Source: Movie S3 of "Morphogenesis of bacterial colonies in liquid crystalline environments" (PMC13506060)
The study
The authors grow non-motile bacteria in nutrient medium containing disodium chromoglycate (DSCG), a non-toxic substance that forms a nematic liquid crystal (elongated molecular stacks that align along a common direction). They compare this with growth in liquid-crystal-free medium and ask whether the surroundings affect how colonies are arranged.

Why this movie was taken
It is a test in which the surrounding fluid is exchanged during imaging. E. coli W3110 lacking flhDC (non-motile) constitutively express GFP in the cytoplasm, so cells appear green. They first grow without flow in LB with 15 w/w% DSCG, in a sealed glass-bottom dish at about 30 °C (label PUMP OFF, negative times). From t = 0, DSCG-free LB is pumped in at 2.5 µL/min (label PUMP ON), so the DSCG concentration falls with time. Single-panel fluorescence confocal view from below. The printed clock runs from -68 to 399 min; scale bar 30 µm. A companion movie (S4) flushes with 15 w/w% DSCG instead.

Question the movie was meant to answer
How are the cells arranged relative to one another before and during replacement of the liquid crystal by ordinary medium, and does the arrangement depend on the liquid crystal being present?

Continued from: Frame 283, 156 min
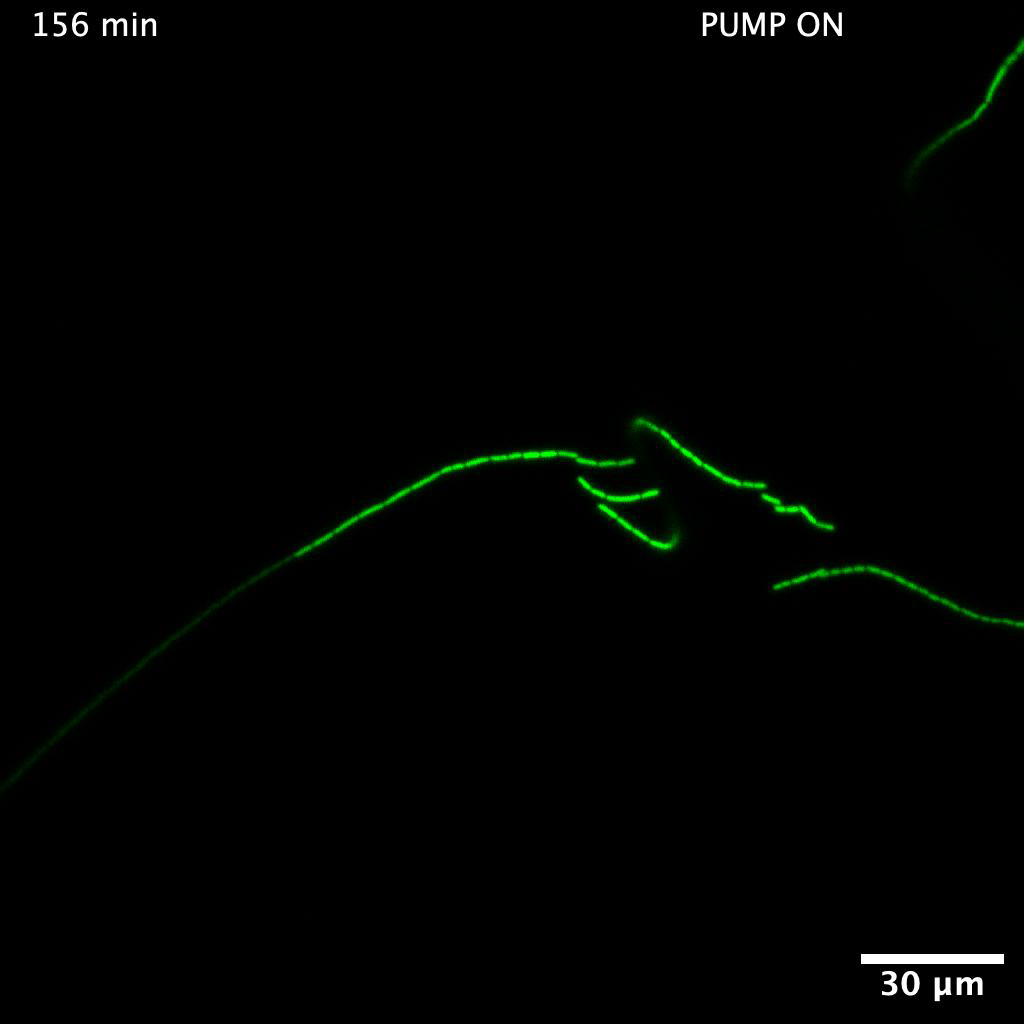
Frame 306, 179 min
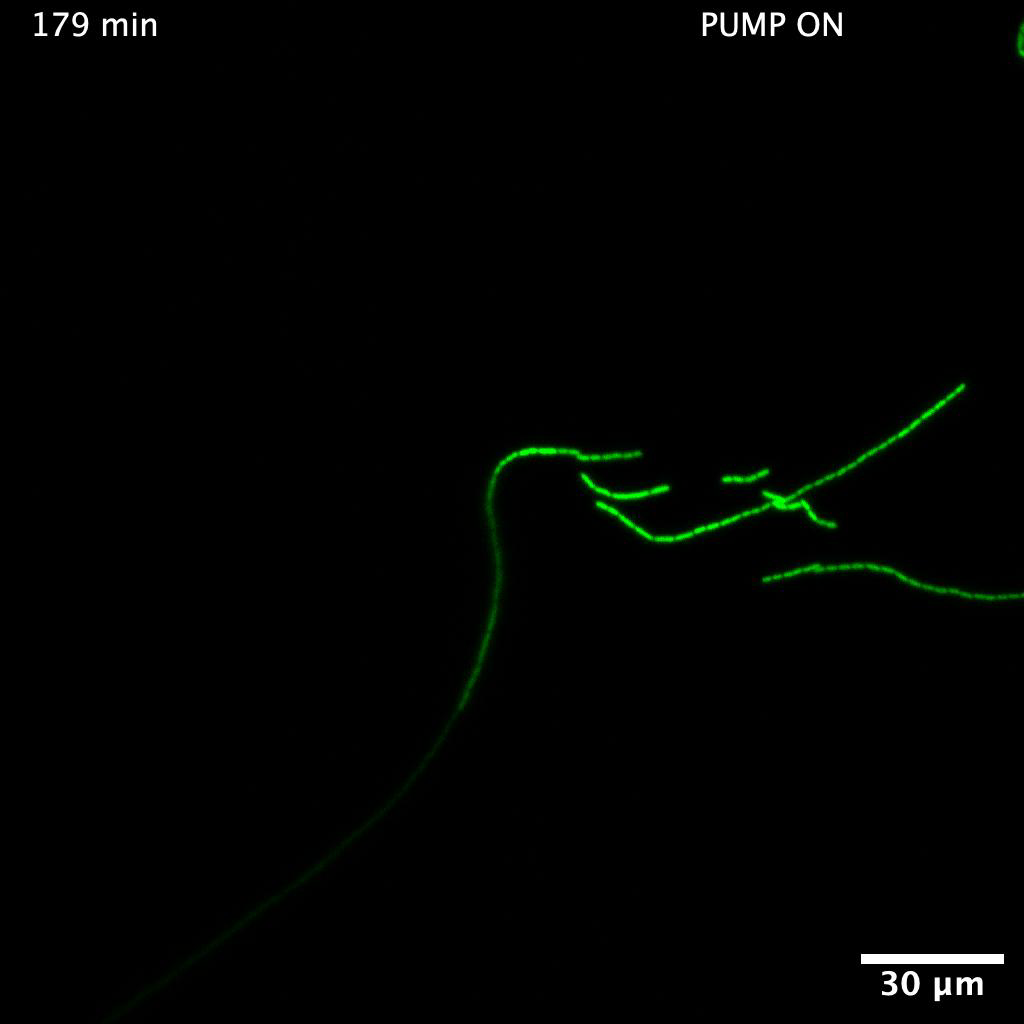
Parts of the colony now behave like chains pinned to the glass in places and free elsewhere. Short fragments and the cells beside the breaks stay within a few µm, while unpinned stretches sweep tens of µm, all toward the long arm's side. The dim-ended arm, until now the steadier one, swings the most: it bends through a right angle beside the pinned cells and its outer part moves by about 50 µm. Flow probably drags these stretches, and adhesion, rather than residual nematic order, may be what stops the fragments scattering.

The faint arc beside the main fold proves to be a real link. The fold travels along the chain as one limb shortens and the other lengthens, until a junction parts between 171 and 175 min. This leaves a 9 µm piece behind, and the freed tail swings out into a nearly straight file about 70 µm long. It crosses another fragment without aligning to it. Chains also cross one another in the companion with constant DSCG, so crossing does not by itself show that nematic order is lost.

Growth has slowed further: the U-shaped run and the brighter part of the dim-ended arm lengthen only about 6–8%, against nearly 40% expected. Cooling, altered nutrients or osmotic change could explain this.

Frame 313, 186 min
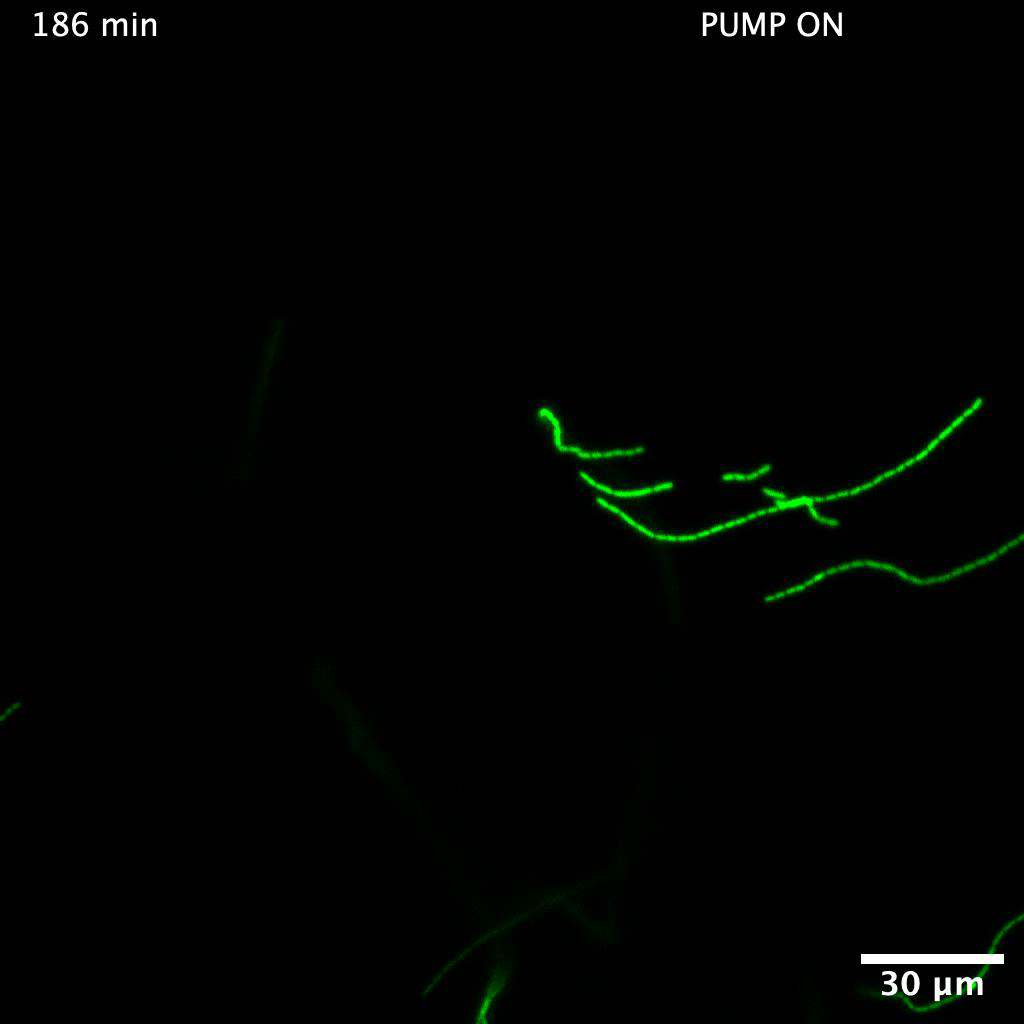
The dim-ended arm is now swept across its own colony, probably dragged by flow, while cells held near the glass act as an anchor. From 180 min the bend next to the anchored cells tightens, and the arm moves nearly 40 µm toward the long arm's side within 3 min, passing over or under the other fragments. A faint arc still links it to the anchored cells at 183 min; after that the link is lost from focus, so breakage cannot be judged. The anchored stretch first swings outward, then its in-focus length falls from about 20 to 9 µm, ending in a bright spot: cells probably tilting end-on, not shrinking.

Around 185 min the free file bows and comes to lie along a few cells of the kinked fragment. The dimmer file on the other side of the second break, which is the base of the long arm, also changes shape, so a common flow shift is likely. Neither file breaks.

Chains entering from several sides may be distant parts of this colony or neighbours. They cross at varied angles, but chains also do so in the companion with constant DSCG, so this says little about how much nematic order remains.

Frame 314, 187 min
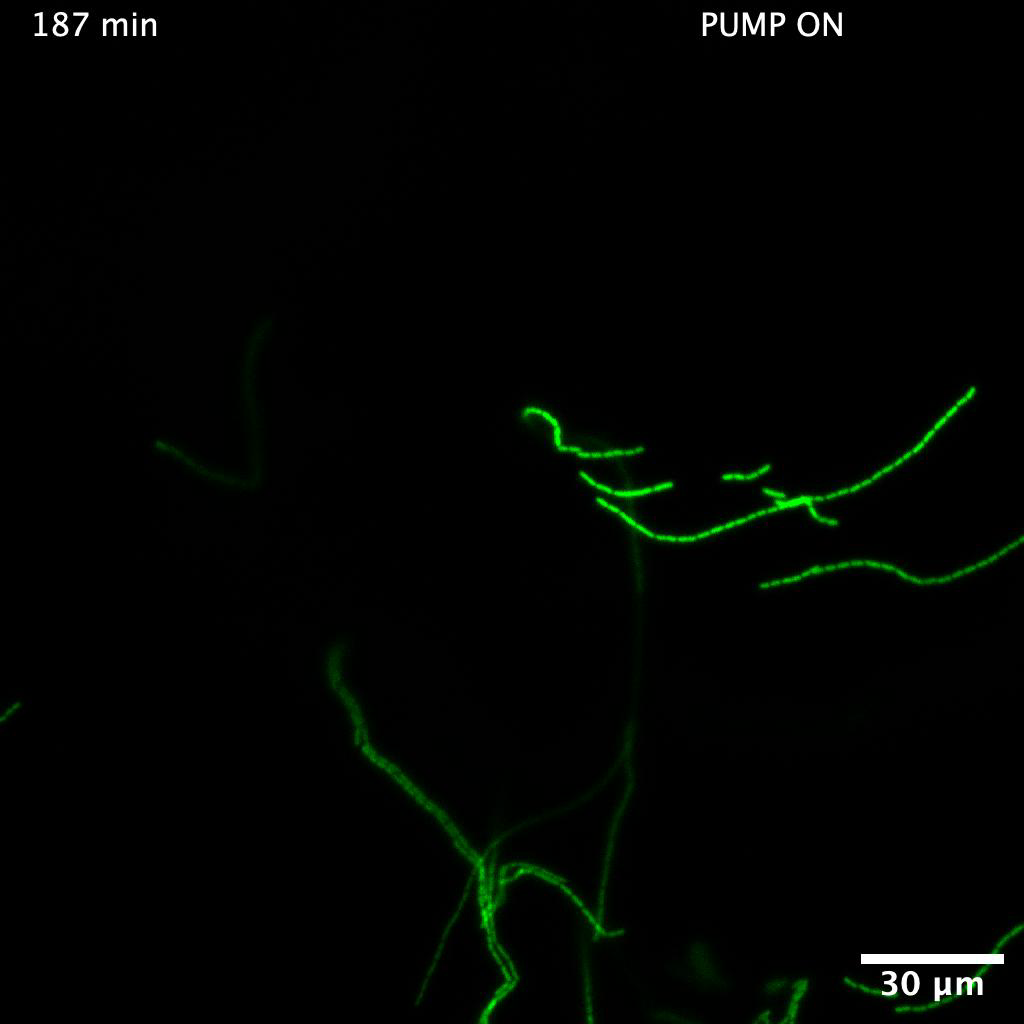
Raised chains are now settling toward the glass, and some have gathered side by side into bundles. In a minute they come into focus while the cells beside the breaks stay put and equally sharp, so the chains moved rather than the focal plane. Growth is far too slow for this; shifting flow or sinking is likely.

One bundle shows two or more parallel files along much of its roughly 90 µm, the first clear side-by-side packing of chains. The pairing probably formed out of focus, by a chain folding back or separate chains meeting. The companion flushed with constant DSCG also forms parallel bundles, so this packing belongs to colonies in the liquid crystal and is not a product of washing. Sisters within the resolvable files still lie end to end.

A faint thread now runs from near the anchored cells past the fragments to a fork. It is the dim-ended arm, so that arm may still be attached. The anchored stretch's bright tip lengthens by about 4 µm, supporting tilt. Two free ends nearby shift only about 3 µm.

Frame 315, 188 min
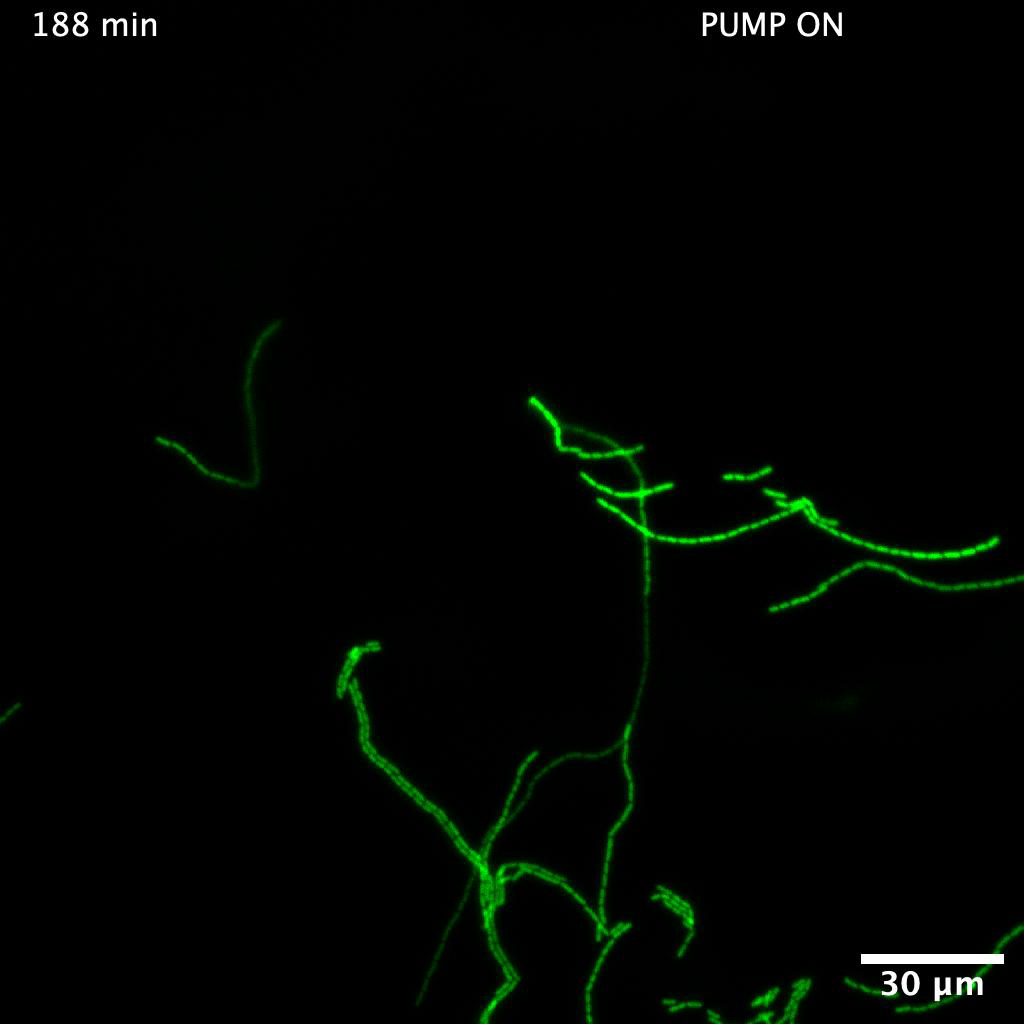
The fastest movement is now far too quick for growth, and shifting flow is the likely driver. The outer half of the free file swings about 32 µm toward the long arm's base in roughly a minute, hinging sharply where it meets the kinked fragment. Its inner half barely moves, and its contour stays near 90 µm. The contact therefore acts as a pivot, through adhesion or entanglement, and the swing lays a few cells alongside the fragment. The long arm's base shifts the same way by about 5 to 9 µm, supporting a common flow. No sister junction visibly breaks.

More chains have come into the focal plane, probably by sinking. The dim-ended arm is now a continuous, cell-resolved file, recognisable by its GFP step, with its brighter half next to the anchored cells. It meets their side rather than their tip, so attachment is still unproven. At the fork, a brighter file seems to end against this arm, so this is probably contact between chains. The bundle now resolves into parallel files, and another cluster holds several short rows side by side, so lateral packing is becoming widespread.

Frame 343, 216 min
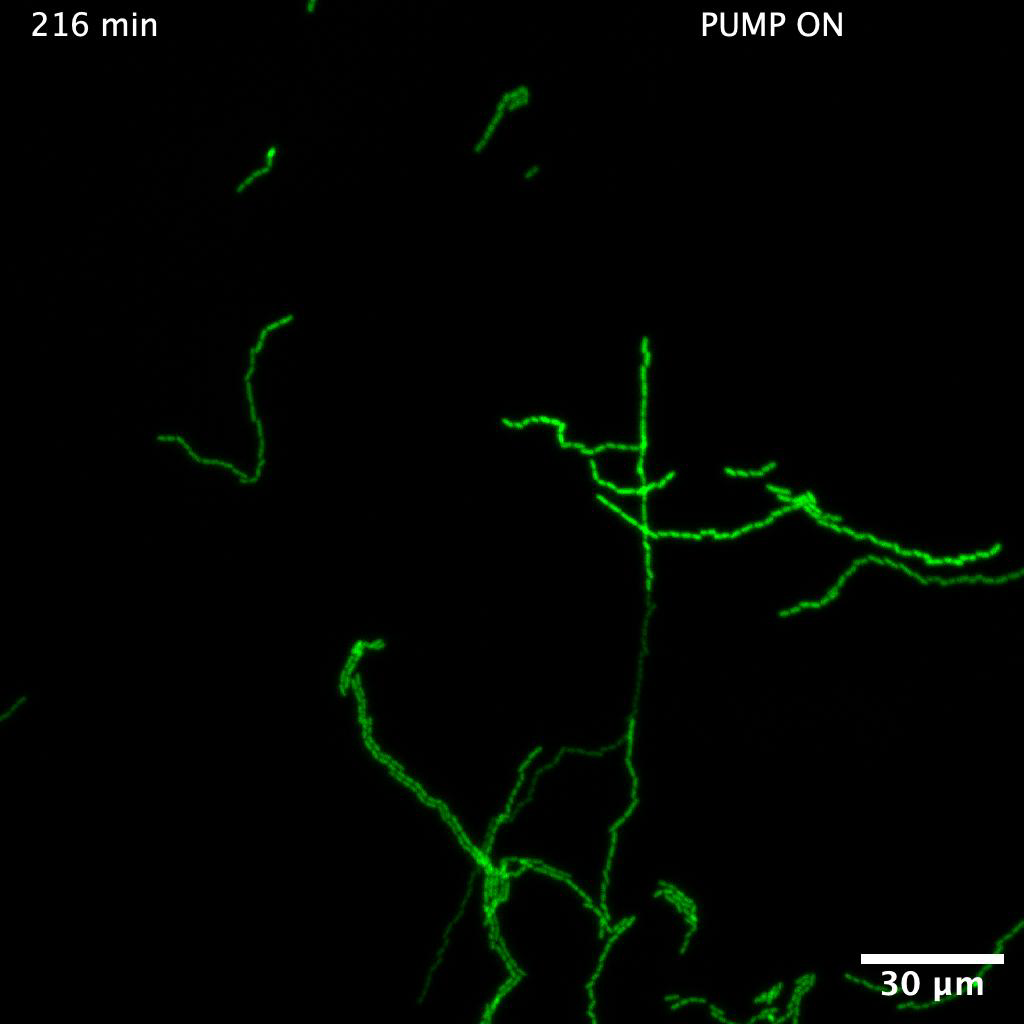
The colony's fast motion has stopped: by 193 min the chains have settled and lie almost still, so adhesion to the glass probably now dominates over flow. Even a short, isolated piece near three newly arrived fragments holds its place until 216 min, without visible Brownian drift.

Before this arrest, between 188 and 189 min, the dim-ended arm swings straight and crosses the anchored cells, exposing a free end about 40 µm beyond the free file. It is therefore no longer joined to them there, though whether a link broke at this moment is unseen. The crossing arm keeps its GFP step: about 50 µm of brighter cells from the free end, then the dim stretch. The anchored tip lies flat as a 12 µm run of cells, confirming the tilt.

From 193 min, smooth files slowly become jagged while their ends shift only 1–2 µm. Slow growth between pinned cells could tilt junctions this way; lost nematic alignment as DSCG dilutes could also let rods hinge. The constant-DSCG companion favours a part for dilution, because its files remain smooth at this stage under the same flow, although they are also less widely pinned. Little net elongation is visible, against nearly 50% expected at the earlier rate, so growth remains strongly slowed. Most sisters stay end to end, but immobilisation means this no longer tests whether DSCG holds them.

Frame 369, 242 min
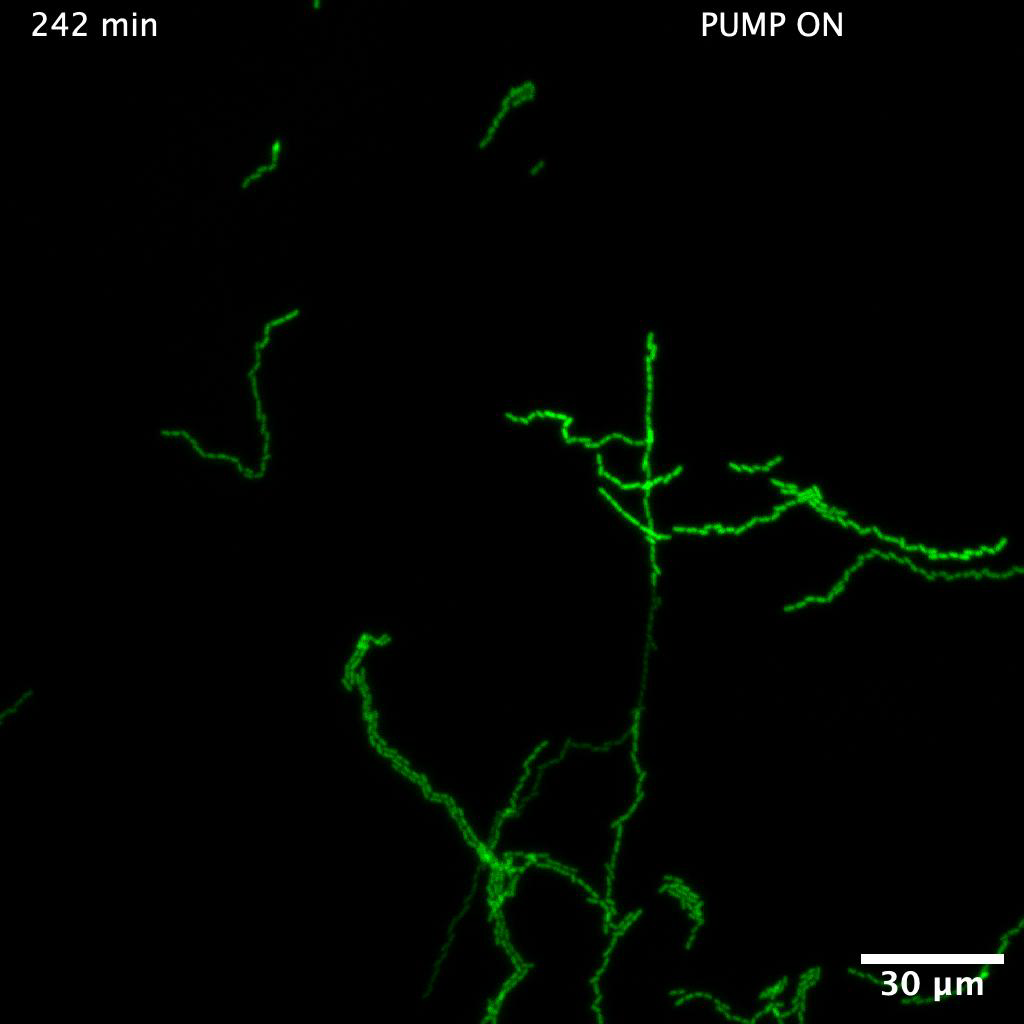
The colony is still pinned, and slow growth now seems to be loosening it junction by junction. The free file kinks where it crosses the dim-ended arm, and between 225 and 229 min its sisters part there, leaving a piece about 17 µm long. The new ends stay only 1–2 µm apart, so adhesion, not an intact link, holds them near each other. Completed wall cleavage may have left this junction weak enough for growth or bending to open it, though diluting DSCG could also matter.

Elsewhere the cells keep tilting into zigzags. The anchored fragment bows into a hump next to the dim-ended arm, short steps appear along that arm, and the cluster where bundles meet splays open. End-to-end spans change by only a few percent (a shared shift of 1–2 µm is probably stage drift), against roughly 40% growth expected earlier. Added length folded between fixed points fits this better than lost alignment alone, which need not create humps. Growth therefore probably continues, but remains strongly slowed.

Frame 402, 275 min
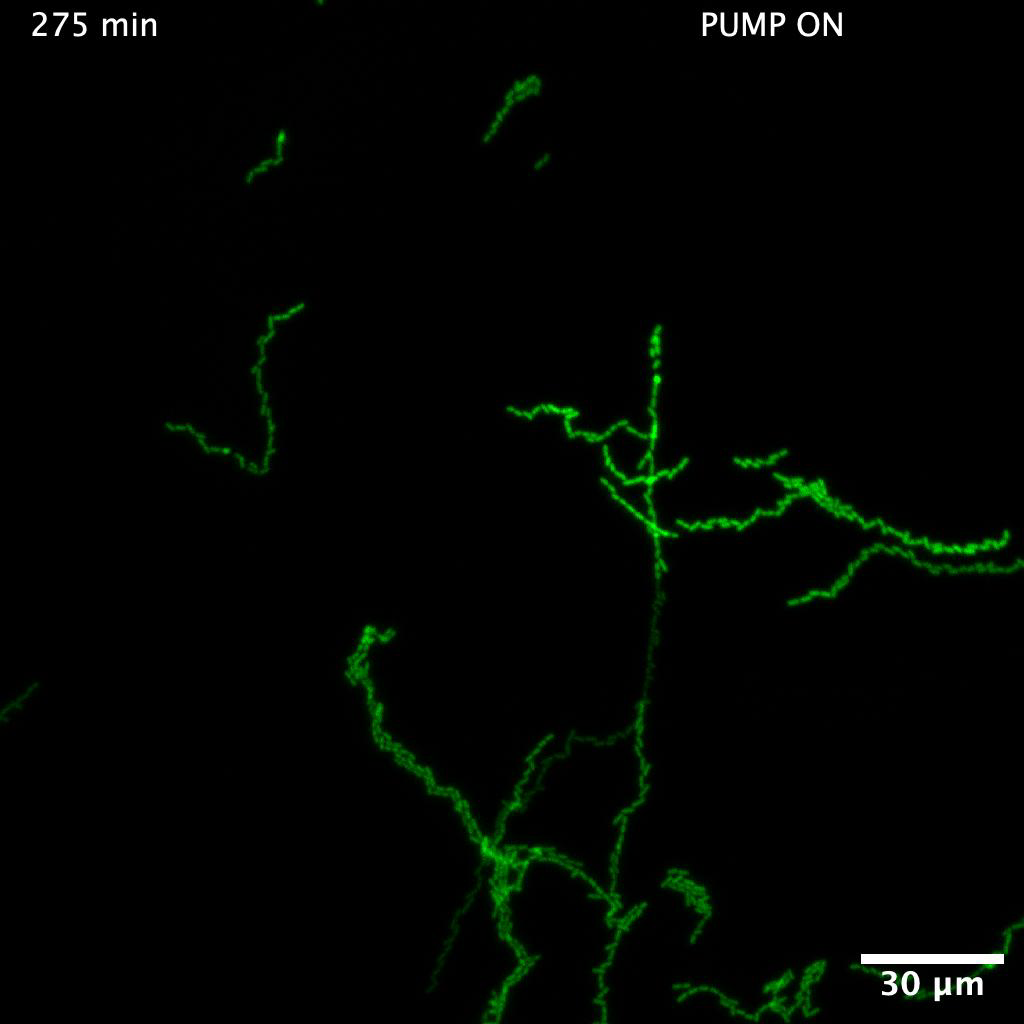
The pinned colony is still slowly crowding itself out of line. The 17 µm piece that parted earlier stays nearly straight while its two ends move apart, reaching about 19 µm and edging past the neighbouring free end. This directly supports continued growth, though a gain of 10–15% compares with nearly 60% expected at the earlier rate. The anchored fragment beside the dim-ended arm keeps the same end-to-end span, yet its hump rises from about 1–2 to 3–4 µm, so added length is probably folding between adhered ends. By 275 min the hump gives way at its apex, where the two poles slip out of line, so folding again ends in a failed junction.

By 258 min a short run of cells also juts sideways from the dim-ended arm, and the bundles look increasingly barbed as rods turn out of their files. Near that arm's free end, the file breaks into separate spots from about 264 to 270 min. Cells there are probably tipping upright, since one spot is bright and round, but sister separation or local GFP loss is possible. Fragments still do not disperse, so adhesion keeps masking whether DSCG is needed for alignment.

